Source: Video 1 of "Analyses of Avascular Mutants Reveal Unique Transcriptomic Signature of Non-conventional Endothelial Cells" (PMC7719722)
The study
The authors ask where endothelial cells come from in zebrafish embryos, and what endothelial cells are like in mutants lacking Npas4l or Etsrp, two transcription factors central to the endothelial programme. They use live imaging, lineage tracing and transcriptomics.

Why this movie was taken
It compares the trunk of an npas4l-null embryo with that of a wild-type sibling. Both carry Tg(kdrl:eGFP), which labels endothelial cells green. Wild-type is above, npas4l-null below. The printed label gives 40 to 44 hpf (hours post-fertilization); there is no running clock and the frame interval is not stated. The scale bar is 250 µm. White asterisks were added by the authors to mark positions of interest in the mutant. It is not stated whether frames are projections or single planes, so changes in focus may affect what is visible.

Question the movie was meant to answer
How are kdrl:eGFP+ cells arranged in the trunk of the mutant, do they change over this period, and how do they compare with the wild-type sibling, including its intersegmental vessels?

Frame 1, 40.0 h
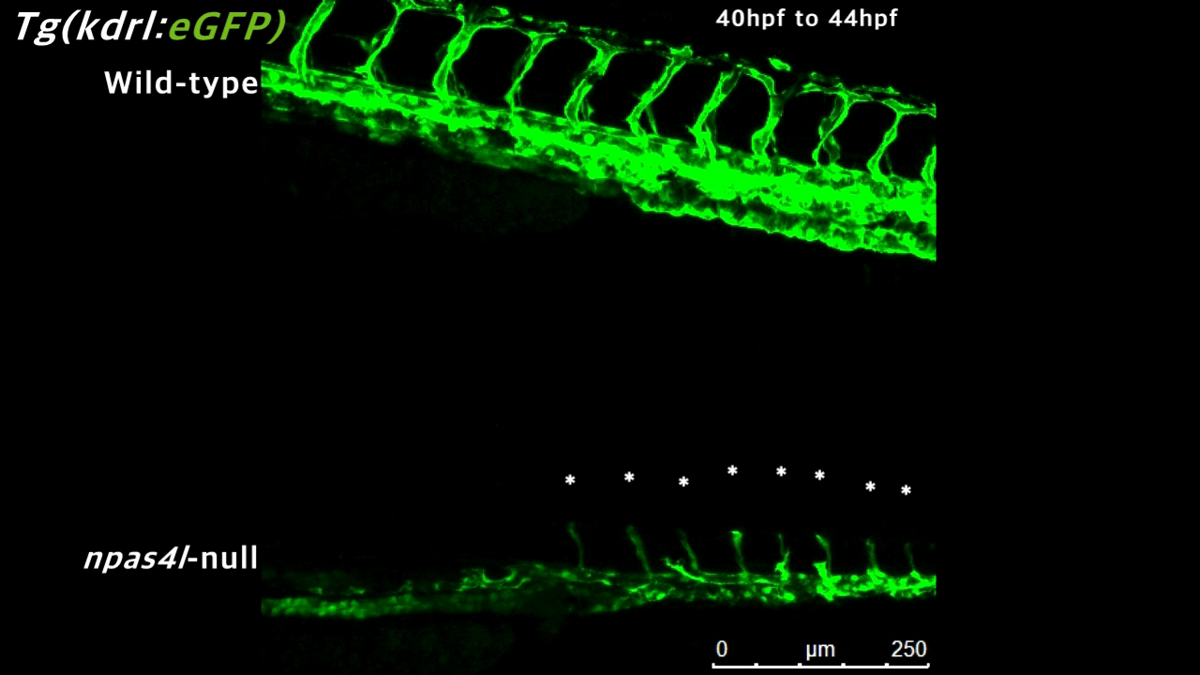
Endothelial cells in the zebrafish trunk normally descend from mesodermal progenitors that assemble the dorsal aorta and cardinal vein. Intersegmental vessels then sprout between the somites and join dorsally into the longitudinal anastomotic vessel. From other work, Npas4l acts near the top of this programme, switching on etsrp and other endothelial and blood genes. The movie asks what kdrl:eGFP+ cells remain without it, and whether they can build vessels.

At 40 hpf the wild-type sibling has the expected network: dense axial vessels, a caudal plexus riddled with gaps, and intersegmental vessels arching up to a largely joined dorsal vessel. Some intersegmental vessels have paired strands at the base, possibly secondary venous sprouts, which elsewhere leave the cardinal vein from about 34 hpf (PMC7904002), or overlapping left and right vessels.

The npas4l-null embryo is severely depleted but not empty. Its kdrl:eGFP+ cells form a thin, irregular axial strand with brighter clusters toward the tail. There, eight slender processes rise below the asterisks at roughly segmental intervals, about half the wild-type vessel height and shorter toward the tail; none joins a dorsal vessel. Farther forward, scattered labelled cells lie above a ventral band of rounded bodies, with no processes. The spacing suggests that somite-based guidance still operates, but the reporter shows kdrl promoter activity, not proven endothelial identity, and one frame cannot show whether these processes are growing, stalled or regressing.

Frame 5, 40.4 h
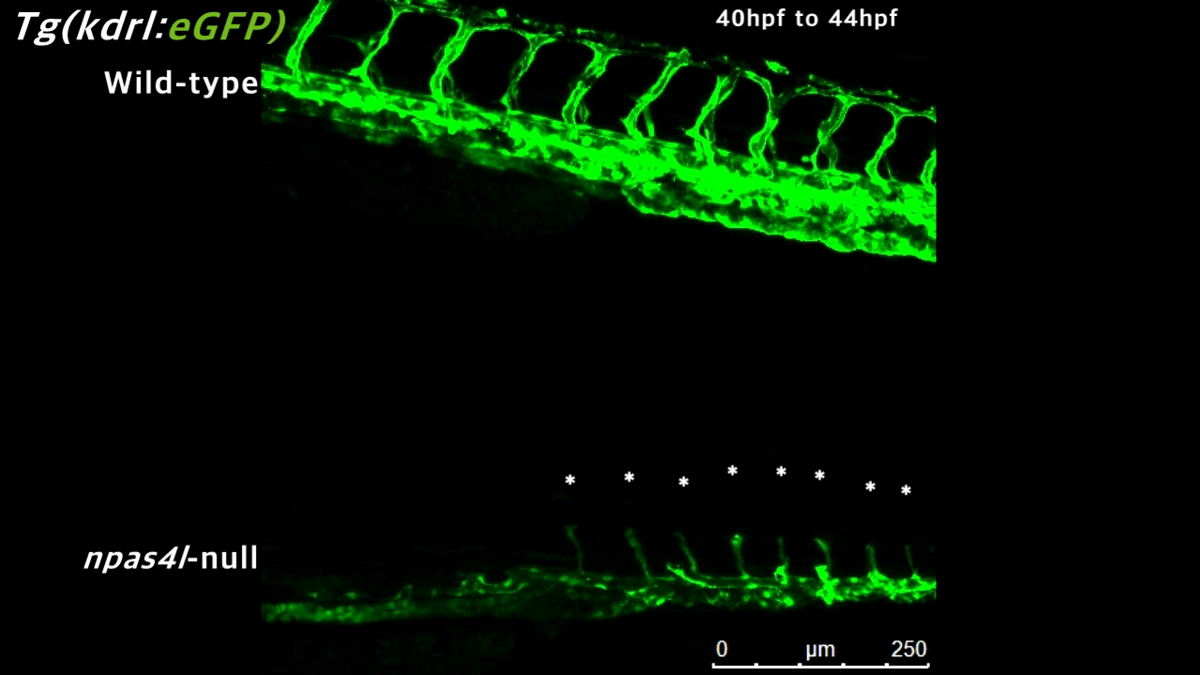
Over this short interval both embryos mostly hold their architecture. In the npas4l-null embryo, the kdrl:eGFP+ cells keep all eight processes attached to the axial strand, with no clear gain in height, branching or dorsal connection. The tip of the fourth process narrows to a compact bright spot, perhaps a cell rounding up or changing plane, but its reach hardly changes beyond a slight shift shared with the whole trunk. Rapid extension is therefore unlikely, although about 25 minutes is too short to tell slow growth from arrest.

The wild-type sibling keeps its joined intersegmental vessels, and their paired basal strands persist, so these are stable features rather than brief protrusions. Just above its dorsal aorta, a small isolated kdrl:eGFP+ body appears partway through, edges tailward toward the next vessel and becomes smaller and rounder. It could be a migrating cell or a cell fragment, perhaps carried by a macrophage; its origin is not visible, and it may have entered from another plane.

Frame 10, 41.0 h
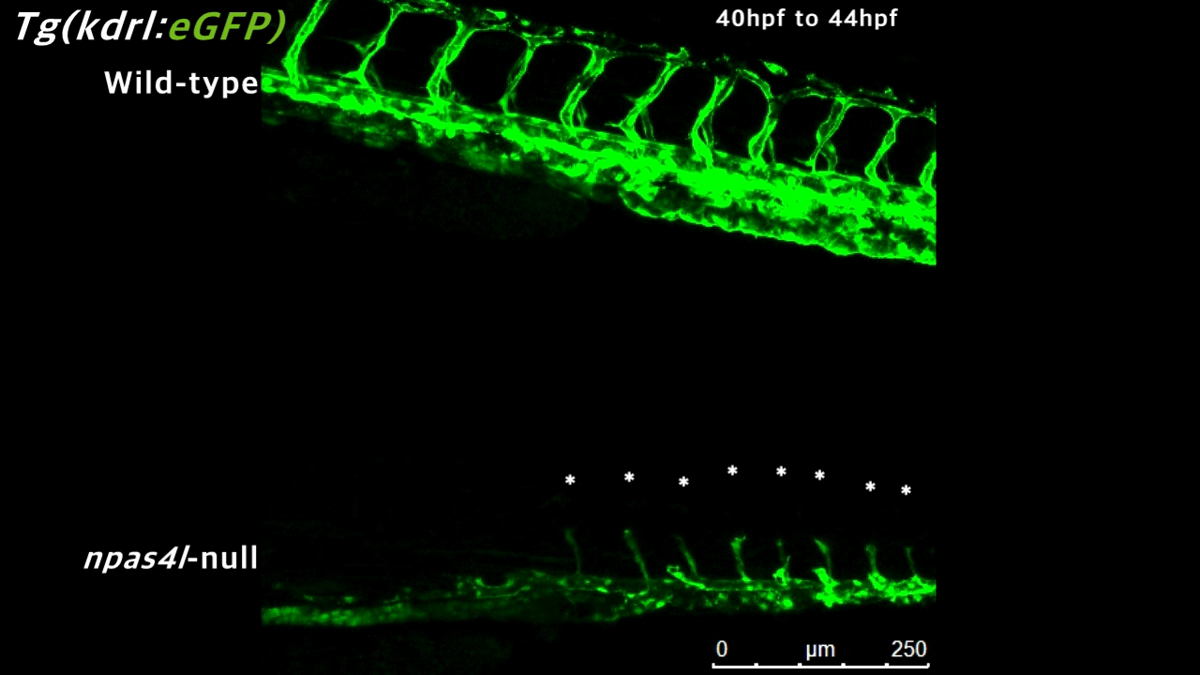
The wild-type sibling keeps its joined network and remodels it locally. The small kdrl:eGFP+ body noted earlier meets the base of the next intersegmental vessel early in the interval, then persists there as a short, pointed foot. This makes drifting debris less likely and fits a migrating endothelial cell or detached piece attaching to the vessel, although overlap in depth could mimic contact. In that segment a slender strand still crosses a broader, hollow-looking one with no clear change in calibre, so these are probably two neighbouring vessels seen in overlap. From about 40.8 h the sixth vessel sends a pointed spur headward from its basal bend, just above the aorta, reaching roughly 17 µm; an endothelial cell is probably starting to probe the space toward the fifth vessel.

In the npas4l-null embryo, kdrl:eGFP+ cells change shape without extending the network. The fourth process's compact tip opens into a small fork, so the earlier rounding was transient or a focus effect. The long cell beside the third process's base shortens and curls at its front. All eight processes remain, but none clearly climbs or joins a neighbour, suggesting motile cells whose activity does not produce sustained sprouting here.

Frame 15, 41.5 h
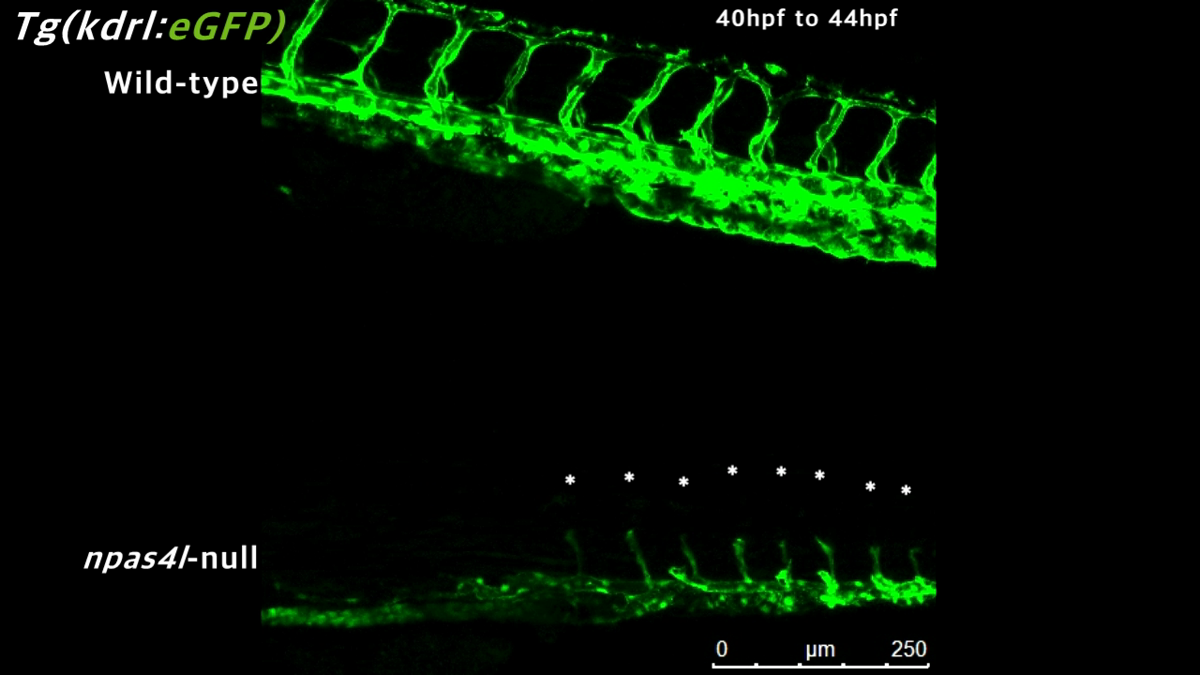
Endothelial cells in the wild-type sibling keep probing from vessels that are already connected. The sixth intersegmental vessel's basal spur doubles to about 36 µm, running headward just above the aorta toward the fifth vessel at roughly 35 µm/h. Such persistent, directed growth fits an advancing sprout better than a brief filopodium. The seventh vessel begins the same behaviour: its blunt basal bend grows a forked bulge and then two short tips facing the head. Both could belong to the secondary venous wave, but nothing here reports venous identity, and neither has made a clear new connection. An isolated kdrl:eGFP+ body also appears below the anterior trunk at the end; its identity and origin are unclear.

In the npas4l-null embryo, kdrl:eGFP+ cells again change shape without adding reach. The fourth process's fork closes into a single narrow tip, while the long cell by the third process's base stays curled at its front and about the same length. These cells retain protrusive activity but do not stabilise it into upward growth. All eight processes remain at about the same height after 1.5 hours, strengthening the case for stalled rather than slow sprouting.

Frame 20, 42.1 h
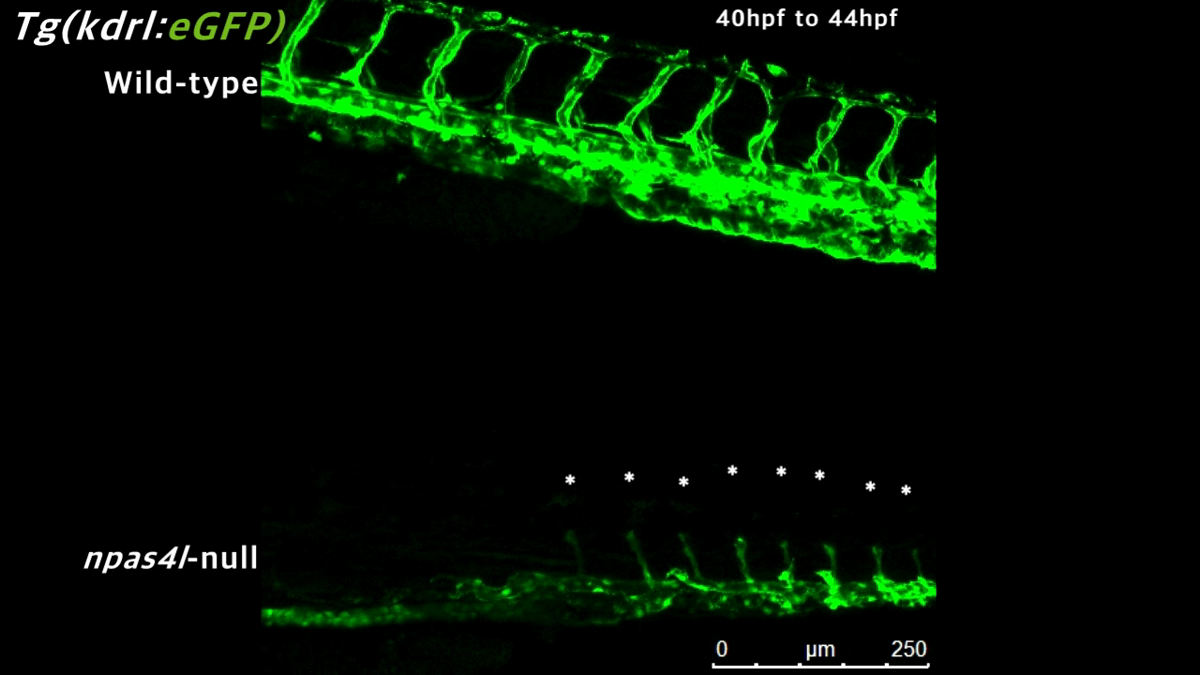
Endothelial cells in the wild-type sibling are now building longitudinal strands just above the aorta. The sixth vessel's spur crosses its segment and reaches a strand at the base of the fifth, although overlap in depth could mimic contact. The seventh vessel's headward spur lengthens to about 30 µm, and short projections also start from its tailward side. At mid-height, the sixth vessel's faint headward process becomes clearer, and a second begins tailward late in the interval; these may be cells moving along the horizontal myoseptum, which in other work receives lymphatic precursors from secondary sprouts (PMC8205915).

Isolated kdrl:eGFP+ bodies beneath the anterior trunk look more like motile cells than debris. The first takes successive tailward positions and a second appears behind it. If the leading body is one cell throughout, it covers roughly 130 µm in half an hour, which would be fast for a migrating endothelial cell and fits a leukocyte better, though its identity remains a guess.

In the npas4l-null embryo, remodelling is mainly axial. At the front of the strand, cells send a fine, looping extension farther headward. The long cell at the third process's base has a ragged, curled front. The sixth process straightens and thins, and the eighth fades; none climbs, so motility still does not become dorsal sprouting.

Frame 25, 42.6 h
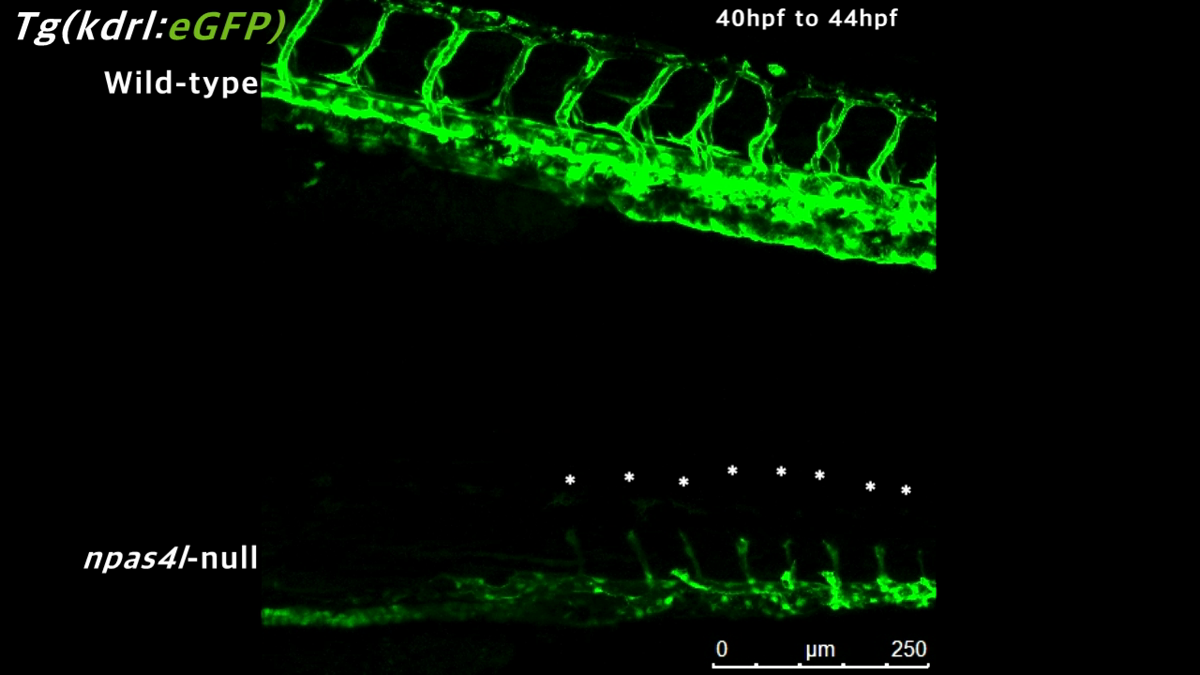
Wild-type endothelial cells extend their longitudinal strands in both directions from the seventh intersegmental vessel. Its headward spur crosses to the base of the sixth, and a new tailward process runs just above the aorta to about 36 µm, most of the way to the eighth. This looks like sustained migration along a shared path next to the aorta, not random probing. At mid-height, a much fainter strand extends tailward from the sixth vessel by about 28 µm, possibly along the horizontal myoseptum. The older vessels stay joined.

Isolated kdrl:eGFP+ cells below the anterior trunk behave like actively migrating cells. The leading body reverses its earlier tailward course and moves headward, covering roughly 100 µm in half an hour if it is one cell throughout. Another enters nearer the head, moves tailward, then slows, and the two finish close together. Their opposite paths argue against tissue drift or carriage by a shared flow. A leukocyte, perhaps a macrophage, remains my best guess; whether they touch is unclear.

In the npas4l-null embryo, the long cell at the third process's base draws its front end back and becomes more compact. The fine anterior extension persists. All eight processes remain at similar height, the eighth still faint, so sprouting still looks stalled.

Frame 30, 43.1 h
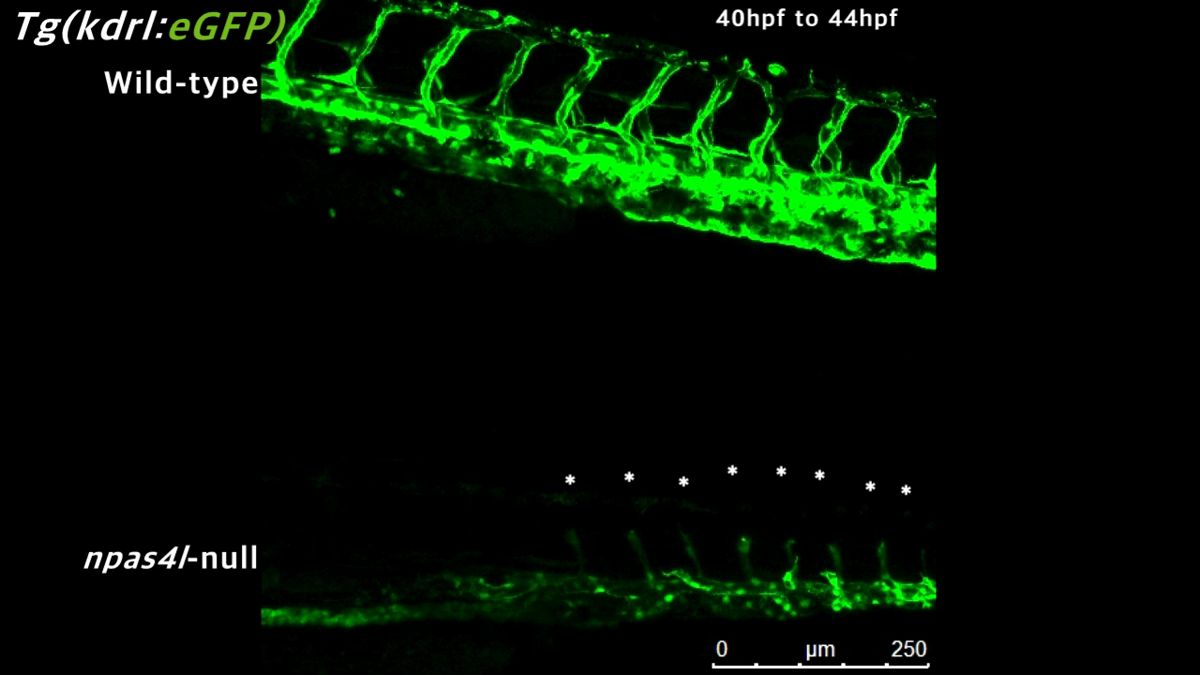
The wild-type sibling gains a probable new connection: the seventh intersegmental vessel's tailward process, growing at about 40 µm/h, reaches the base of the eighth by the end of the interval. Similar strands now span the segments on either side of the sixth vessel, so endothelial cells are assembling a chain of longitudinal links above the aorta; whether any has a lumen or carries blood is not shown. The fainter mid-height strand behind the sixth vessel also lengthens toward the seventh. A short spike already standing on the dorsal vessel ahead of the ninth grows taller. Below the anterior trunk the isolated cells separate: one lies farther ventrally, another stays near the axial vessels, and a third appears farther tailward. Their earlier proximity therefore led to no lasting attachment, although they cannot be tracked securely.

In the npas4l-null embryo, the long cell at the third process's base pushes a thin tip headward by about 10 µm. The bright cell at the fifth base raises a fine finger beside the shaft, nearly halfway to its tip, but the shaft itself does not lengthen. Axial cells between the seventh and eighth bases come to outline a darker centre, perhaps a space between cells or a rudimentary lumen. All eight processes remain short and unjoined after three hours, so cell motility persists while dorsal sprouting still appears arrested.

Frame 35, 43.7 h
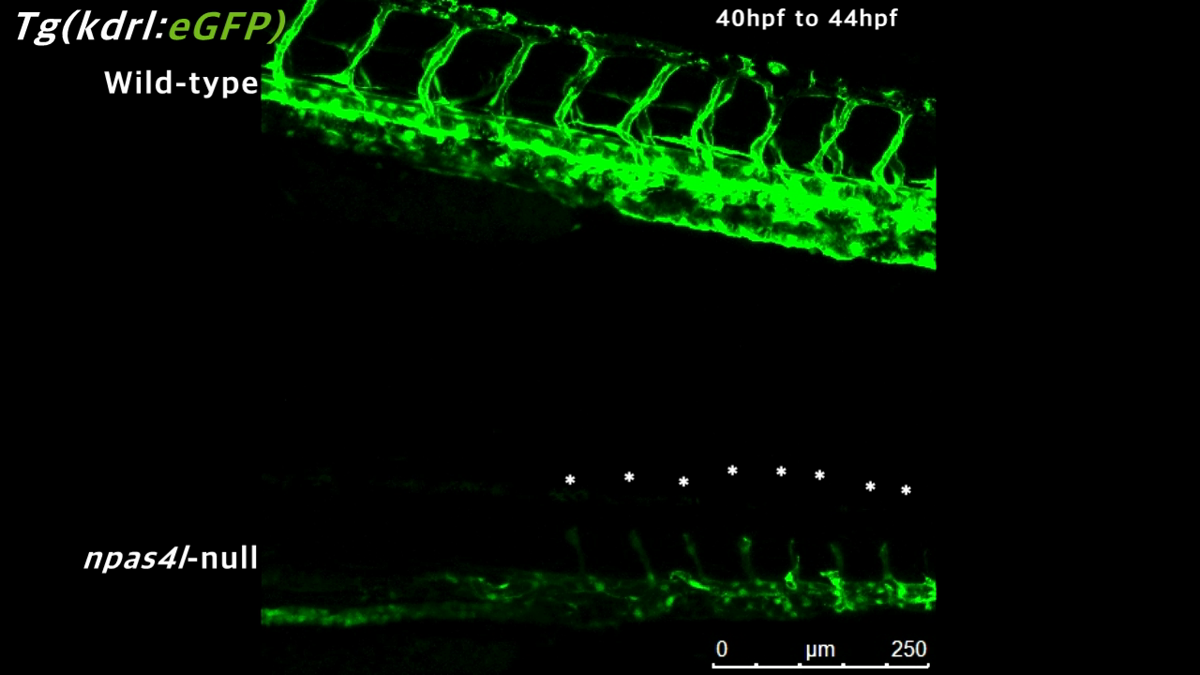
The wild-type sibling keeps its new longitudinal strands. The link from the seventh intersegmental vessel to the eighth persists throughout as a smooth, bright line, which favours a lasting connection over brief contact. The faint mid-height strand from the sixth vessel arrives at the seventh early in the interval and then holds there, thickening toward its far end, as a migrating cell body might. Within the eighth vessel's thin neck, a bright segment becomes more prominent, probably a shifting cell body. The tenth vessel's base opens into a small eye as the second strand behind it becomes clearer; overlapping left and right vessels or a secondary sprout could produce this. The isolated anterior cells disappear from view, and a faint body appears farther tailward; I cannot tell whether it is one of them.

In the npas4l-null embryo, the long cell at the third process's base withdraws its headward tip again. The fifth base's fine finger stays up, while the bright cell at the sixth base keeps a headward-pointing arm. The eighth shaft becomes very faint. None of the eight processes gains clear height, so after 3.7 hours local motility still coexists with apparently arrested sprouting.

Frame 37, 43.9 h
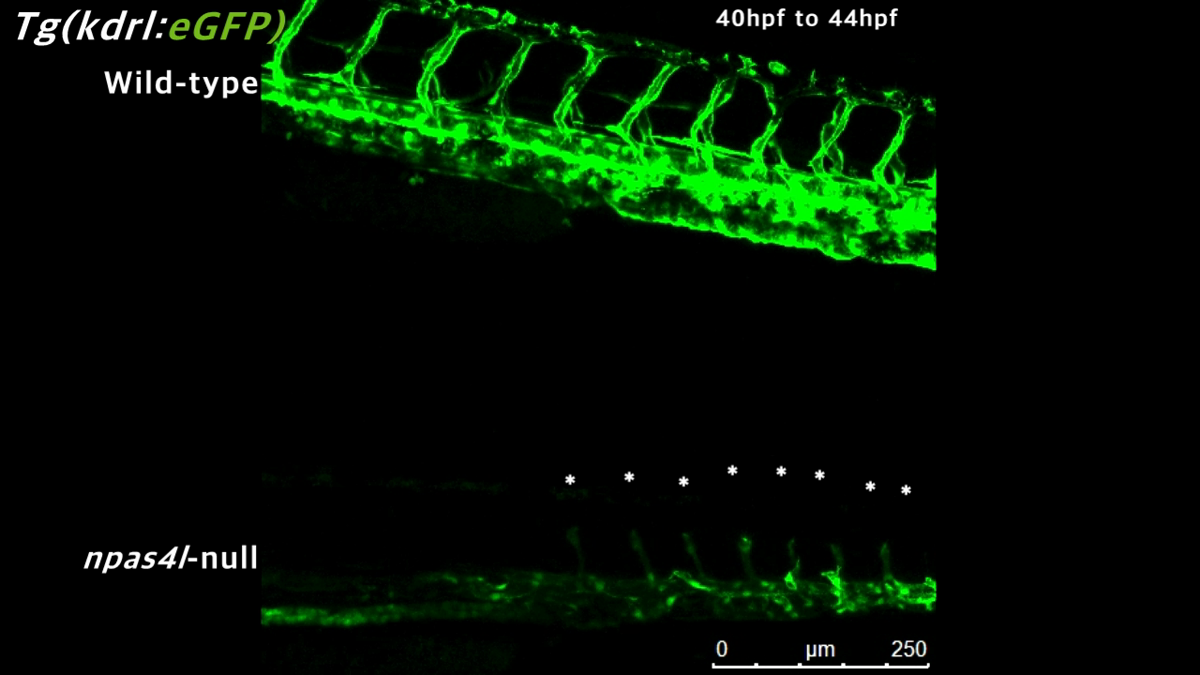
Both embryos essentially hold their architecture in this last short interval, so the contrast between them stands. In the wild-type sibling, the intersegmental vessels stay joined, the longitudinal link from the seventh to the eighth persists, and the eye at the tenth vessel's base remains. A faint, curved kdrl:eGFP+ structure between the third and fourth vessels becomes clearer. It could be a thin endothelial protrusion or a cell coming into focus, and it makes no evident connection. Below the anterior axial vessels, a small isolated body is visible again by the end, but I cannot link it to an earlier one.

In the npas4l-null embryo, the bright cell at the sixth base raises a small spike beside its shaft, and the eighth process is barely detectable, probably from focus or weak reporter signal rather than proven regression. The other seven remain short and unjoined. Over nearly four hours, residual kdrl:eGFP+ cells keep a roughly segmental arrangement and change shape, yet make no sustained dorsal growth. Loss of Npas4l therefore does not abolish these cells or their motility here. Their processes resemble truncated intersegmental vessels that formed before filming, and in this window they are not completed.

